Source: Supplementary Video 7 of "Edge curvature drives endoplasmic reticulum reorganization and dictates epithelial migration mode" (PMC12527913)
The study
The authors grow sheets of MDCK cells (a canine kidney epithelial line) around PDMS stencils of set shapes. Lifting the stencil leaves a gap with convex, concave and flat edges, and cells migrate into it. They ask how structures inside the cells, including the endoplasmic reticulum (ER), are organised at edges of different curvature. The ER is one continuous organelle made of thin tubule networks and dense flat sheets.

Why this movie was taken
It is live imaging of the ER in cells migrating at a concave edge; a companion movie shows a convex edge. The cells express LifeAct, which marks actin (magenta), and were transfected with mApple-Sec61β, a general ER marker (yellow). Not every cell shows the ER marker. No drug treatment is mentioned. Single panel, 61 frames; the printed clock runs from 0 to 60 min, so about 1 min per frame. The paper does not say exactly how long after stencil removal 0 min is. Scale bar 10 µm. The gap and direction of migration are not labelled.

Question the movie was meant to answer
In cells at a concave edge, does the ER change its form or position over time, and if so, where and in which direction?

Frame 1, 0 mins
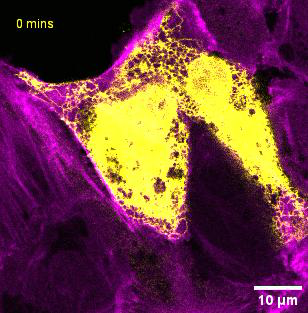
Two neighbouring MDCK cells here carry Sec61β, and they sit at the margin of the sheet, next to a signal-free area that is most likely the gap. Their ER is one continuous membrane system: the nuclear envelope and dense sheets around the nucleus, grading into a tubule network that motors and growing microtubules extend outward (PMC7090928) while shaping proteins curve and fuse it. In other work on MDCK colonies, inward-curving margins build a contractile actin cable, whereas outward-bulging ones crawl (PMC10482382). The experiment asks whether the ER also reorganises as cells work at such an edge.

At the start, both cells are already polarised in ER form. Dense ER fills their bodies, probably sheets and tightly packed membrane around the nuclei, although the marker is saturated there and sheets cannot be told from crowded tubules. Toward the gap it opens into a polygonal mesh of tubules, which nearly reaches the margin in places. LifeAct lines the curved margin as a bright band, consistent with a cable under tension, though myosin is not labelled; a faint LifeAct lamella already spreads beyond the right-hand half of the band, so cable and crawling coexist. A wedge without ER marker but with weak LifeAct separates the two cells from behind, probably an unlabelled cell. Tubules also occupy the rear of both cells, so a loose network is not unique to the front.

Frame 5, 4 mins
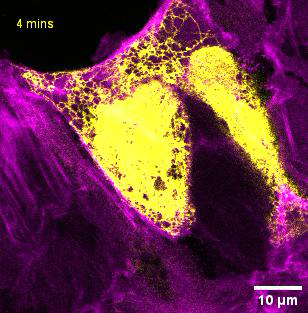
The sheet margin is moving into the gap, and the tubular ER is moving with it. The middle of the actin-lined edge advances by about 2.5 µm and stays concave, while a faint LifeAct lamella persists outside the right-hand half of the band, so some crawling accompanies the cable. The dense ER of the left-hand cell shifts forward by less than 1 µm. The advancing strip is therefore filled by a widening tubule mesh, which argues that the network is being extended and remodelled, rather than the whole ER being carried forward. Near the pointed corner the polygons open up and long single tubules span them, probably drawn out along microtubules and joined by fusion, though neither is labelled.

More than half of the advance comes in the first minute, when the right-hand nuclear region also shifts about 2 µm toward the gap and the ER-marker-free wedge between the cells lengthens by 5-6 µm. That step is larger than any later one and tissue far behind the margin shifts too, so a refocus, a small stage shift or a longer real interval probably contributes. Behind the left-hand cell's rear, a small signal-free opening appears between it and the cells that follow, perhaps because the front cells pull away from them. There is no clear conversion of tubules to sheets yet.

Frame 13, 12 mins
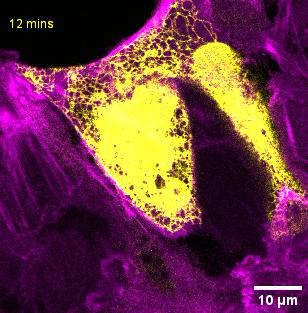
The margin has slowed, and the ER behind it is mostly being rearranged in place. The actin band advances by only about 1 µm in eight minutes, and the front of the left-hand dense ER stays nearly fixed. Just ahead of that dense ER, about 7 µm behind the middle of the margin, a crowded ER patch now stands out from the mesh, either a small sheet or tightly packed tubules. Close to the margin the ER stays a mesh, covering about 40% of the strip. At the pointed corner tubules roughly double their coverage, and long single tubules now run between the marginal loops and the right-hand dense ER, probably extended along microtubules. That right-hand dense ER itself creeps more than 1 µm toward the gap.

The LifeAct lamella outside the band has largely withdrawn, leaving the cable as the main actin structure on this stretch of margin. LifeAct meanwhile brightens in the unlabelled neighbour by the left end of the arc, perhaps where the cable anchors and bears load. The signal-free opening behind the left-hand cell widens to about 25 µm², so the sheet is parting at the rear while its front advances.

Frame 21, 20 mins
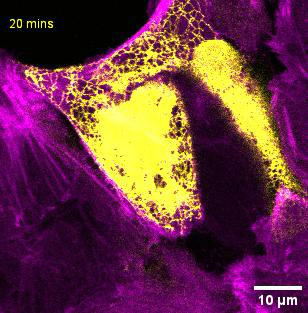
The margin has almost stalled, yet the tissue behind it keeps rearranging. The main event is at the cell boundary: from about 15 minutes the ER-marker-free wedge between the labelled cells spreads by about 4 µm across the front of the left-hand dense ER, cutting part of the mesh off from it. The wedge carries LifeAct well above the empty gap, so it is probably cytoplasm, either of an unlabelled cell pushing in or of the right-hand cell; the mesh in front may therefore belong partly to the right-hand cell.

The actin band moves by less than 0.5 µm and the left-hand dense ER holds its position. The crowded ER patch ahead of it becomes brighter, still about 7 µm from the margin, while the mesh elsewhere opens into larger polygons in places, through tubule retraction and ring closure or withdrawal of membrane.

At the left end of the arc, the ER-filled tip retreats by 1-2 µm while the unlabelled neighbour's LifeAct fibres become clearer and fan from the same corner, probably bearing load where the cable anchors. At the back of the right-hand cell, the rear tubules fade between about 14 and 18 minutes where a following cell's LifeAct overlaps them, perhaps as that cell slides beneath or over them. The opening behind the left-hand cell keeps widening.

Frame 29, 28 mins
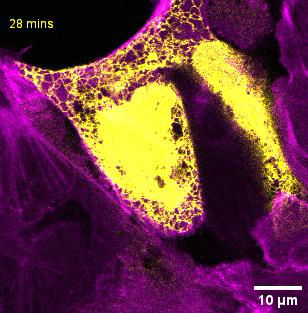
The ER front is now building up against the concave margin, although the margin itself has stalled. Between about 24 and 28 minutes the ER behind the middle of the actin band fills in: within 3 µm of the margin its coverage rises from about 40% to 60%, and wider bright patches appear among the tubules. Membrane is probably moving forward from the crowded patch behind, as sheets or as tightly packed tubules, which this resolution cannot separate. Focus could sharpen or blur the mesh but would not easily raise the mean ER signal here alone. The left-hand dense ER keeps its front position, so the cell body does not follow.

At the left end of the arc the ER-filled tip pushes out by about 2-3 µm, reversing its earlier retreat, and polygonal tubules fill the new strip, probably by growing along microtubules and fusing. In the unlabelled neighbour, the LifeAct fan fades while actin stays bright at the corner and a thin protrusion reaches into the gap. Local release of tension might let the tip extend, but tension is not measured.

The wedge over the front of the left-hand dense ER continues to thicken. That cell's rear becomes more clearly reticular, and an ER-free hole enlarges along its inner flank, perhaps around a vacuole. The opening behind it has reached its widest, about 40-45 µm², near 26 minutes.

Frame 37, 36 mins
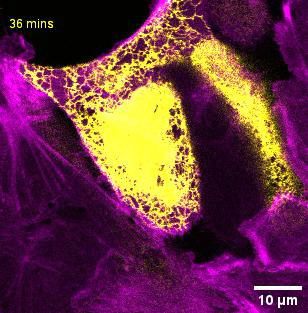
The concave margin barely moves, by about 0.3 µm at its middle, and the ER keeps crowding toward it. The denser ER that had formed behind the middle of the band persists, and the stretch toward the right end now thickens too, its coverage near the margin rising from about 40% to 60%. Thicker strands there might be small sheets or bundled tubules, unresolved here. Near the left corner the ER stays openly tubular, with wide polygons, probably kept open by ring closure and retraction. The left-hand dense ER keeps its front position.

Reticular ER also spreads along the left-hand cell's inner flank and rear, where the dense mass loosens, so membrane may be redistributed within the cell. The large ER-free hole becomes smaller and irregular, so a stable vacuole is less likely. The right-hand dense ER turns dimmer and grainier, perhaps through focus.

At the left corner, the unlabelled neighbour's thin protrusion broadens into a LifeAct-rich lobe, suggesting local actin-driven crawling beside the cable. Its fibre fan returns and the adjoining ER tip shifts back by about 1 µm, which is compatible with tension and tip position being linked but does not show it. Behind the labelled cells, another unlabelled cell extends about 2 µm into the opening at the rear with a brightening actin edge.

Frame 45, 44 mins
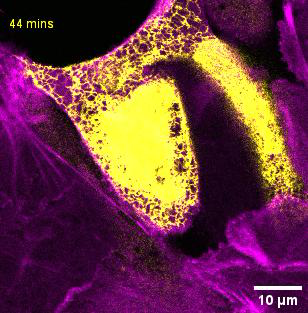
The ER crowding behind the middle of the concave margin grows into a broad patch while the margin barely moves. Between 3 and 5 µm from the margin its coverage rises from about 55% to 70%, and the patch looks hazy and finely textured rather than openly polygonal. It could be a sheet with fenestrations, tightly packed tubules, or tubules partly out of focus; the rise in mean ER signal argues that membrane has really gathered there. Toward the right end the wide polygons give way to smaller, more even loops, probably as new branches and fusions subdivide them. The left-hand dense ER moves about 0.6 µm forward, a first hint that the cell body may be catching up with its front.

At the left corner, the unlabelled neighbour's LifeAct lobe collapses by about 40 minutes, leaving a smooth outline, so crawling there was brief. Behind the labelled cells, by contrast, the follower's pointed edge spreads about 3 µm into a rounded, LifeAct-rich lamella, probably driven by actin polymerisation, and begins to close the opening at the rear. The wedge between the labelled cells goes on advancing across the front of the left-hand dense ER.

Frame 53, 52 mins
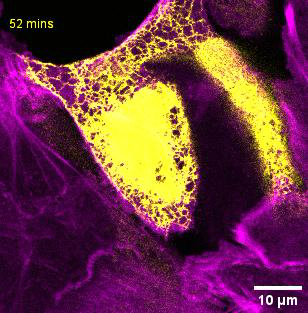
The crowded ER has now reached the middle of the concave margin. Within 3 µm of the actin band its coverage rises to nearly 70%, and broad patches occupy more of the strip than tubules separated by open polygons. The hazy area has therefore moved forward and spread rather than dissolved; small sheets and tightly packed tubules remain possible. Toward the right end the opposite happens: wider polygons and longer single tubules return, so the build-up is local. The margin creeps forward by about 0.5 µm, slightly more toward the left end.

At the left corner the ER-filled tip re-extends by about 2 µm, while the neighbour's LifeAct fibres sharpen into a fan; extension therefore does not require the fan to fade.

The left-hand dense ER draws back by nearly 1 µm at its front, so the hint that the cell body was catching up does not hold. Its rear and inner flank open into larger loops, and the dense area shrinks a little, as expected if membrane is being redistributed out of it, though this is not shown directly. The wedge, having crossed most of the front of that dense ER, comes to rest.

The follower's rounded lamella collapses by about 47 minutes into a pointed edge with a compact LifeAct bundle, probably through actomyosin contraction or lost adhesion; its spreading was transient.

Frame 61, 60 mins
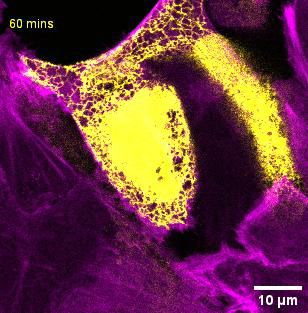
The ER ends the hour at its densest behind the middle of the concave margin, although the margin itself no longer moves. About three-quarters of the strip within 5 µm of the actin band is now covered, mostly by broad, finely textured patches, which may be sheets, tightly packed tubules or both. To either side the network stays tubular: near the left corner some wide polygons close into smaller loops, the right-hand strip keeps an open mesh, and the pointed corner holds a fine, even network. Crowding is therefore a local feature of the middle of the arc. The front of the left-hand dense ER stays nearly in place.

The left ER-filled tip draws back slightly while LifeAct brightens around that corner and along the border with the neighbour, perhaps as actomyosin contracts there. The neighbour's fan and a wavy actin structure fade, though focus could contribute.

At the rear, the left-hand cell shortens by just under 1 µm and its dense ER shrinks further. The right-hand cell's rear tubules disappear as the follower's LifeAct spreads over that spot, suggesting the follower slides beneath or over it, as seems to have happened farther back between 14 and 18 minutes. The follower's compact bundle meanwhile loosens, so that contracted state was also brief.

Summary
The ER is a continuous membrane network that follows a cell's shape as tubules extend, fuse and retract. At 0 min dense ER filled the bodies of both Sec61β-expressing cells, and a tubule mesh occupied the strip behind the concave actin band, beyond which a faint lamella persisted for about 10 min. By 12 min the middle of the arc had advanced about 3 µm, half of it in a first-minute step that may include a refocus or stage shift, and tubules had filled the new space. The margin then crept less than 1 µm in 48 min. During that time crowded ER gathered behind the middle of the arc: a dense patch about 7 µm back at 12-20 min was followed by filling-in at the margin from 24-28 min, and coverage within 3 µm of the margin rose from about 40% at 12 min to 75% at 60. The arc's ends stayed tubular. The left-hand dense ER kept its front position within about 1 µm and shrank by about 15% as its rear and flank loosened. The right-hand dense ER crept about 5 µm toward the gap, about 2 µm of it in the first minute. Behind the front, a signal-free opening grew to 40-45 µm² by 26 min and was then partly closed by a follower.

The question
Largely answered for this cell pair. The ER changed both form and position, toward the concave margin. First tubules extended with the advancing edge (0-12 min); then, with the edge nearly still, ER accumulated behind the middle of the arc (mainly 24-60 min), changing from open mesh to broad, finely textured patches. These look sheet-like, but sheets and tightly packed tubules cannot be separated with Sec61β at this resolution. Two other concave-edge movies from the study also show dense ER gathering near the margin, whereas the cell in the convex companion keeps an open tubular mesh, much of the time behind an ER-poor lamella. Saturation, focus, cell thickness, uncertain cell boundaries and the small number of cells limit the answer, and this movie alone cannot show that curvature is the cause.

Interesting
1. ER accumulates behind a margin that has almost stopped (24-60 min), so the build-up is not simply carried by advance. Tension from the actin cable, microtubule-based transport or thickening of the cell could cause it; this is a guess. I am confident of the accumulation, less of its sheet identity. Climp63 and reticulon markers with super-resolution z-stacks would test form; laser-cutting the cable or low-dose nocodazole would test cause.

2. An ER-marker-free wedge spreads across the front of the left-hand dense ER (mainly 15-50 min). Its LifeAct signal is well above the empty gap, so it is probably cytoplasm: an unlabelled cell wedging in, or the right-hand cell extending over its neighbour. A membrane or junction marker with z-stacks would show whose mesh lies in front.

3. The corner ER tip moves back and forth (retreating by 20 min, out at 28 and 52) while nearby actin structures come and go, without consistent coupling. Microtubule dynamics may drive the tip more than actomyosin tension does; this is a guess. Imaging microtubules and myosin together would separate them.

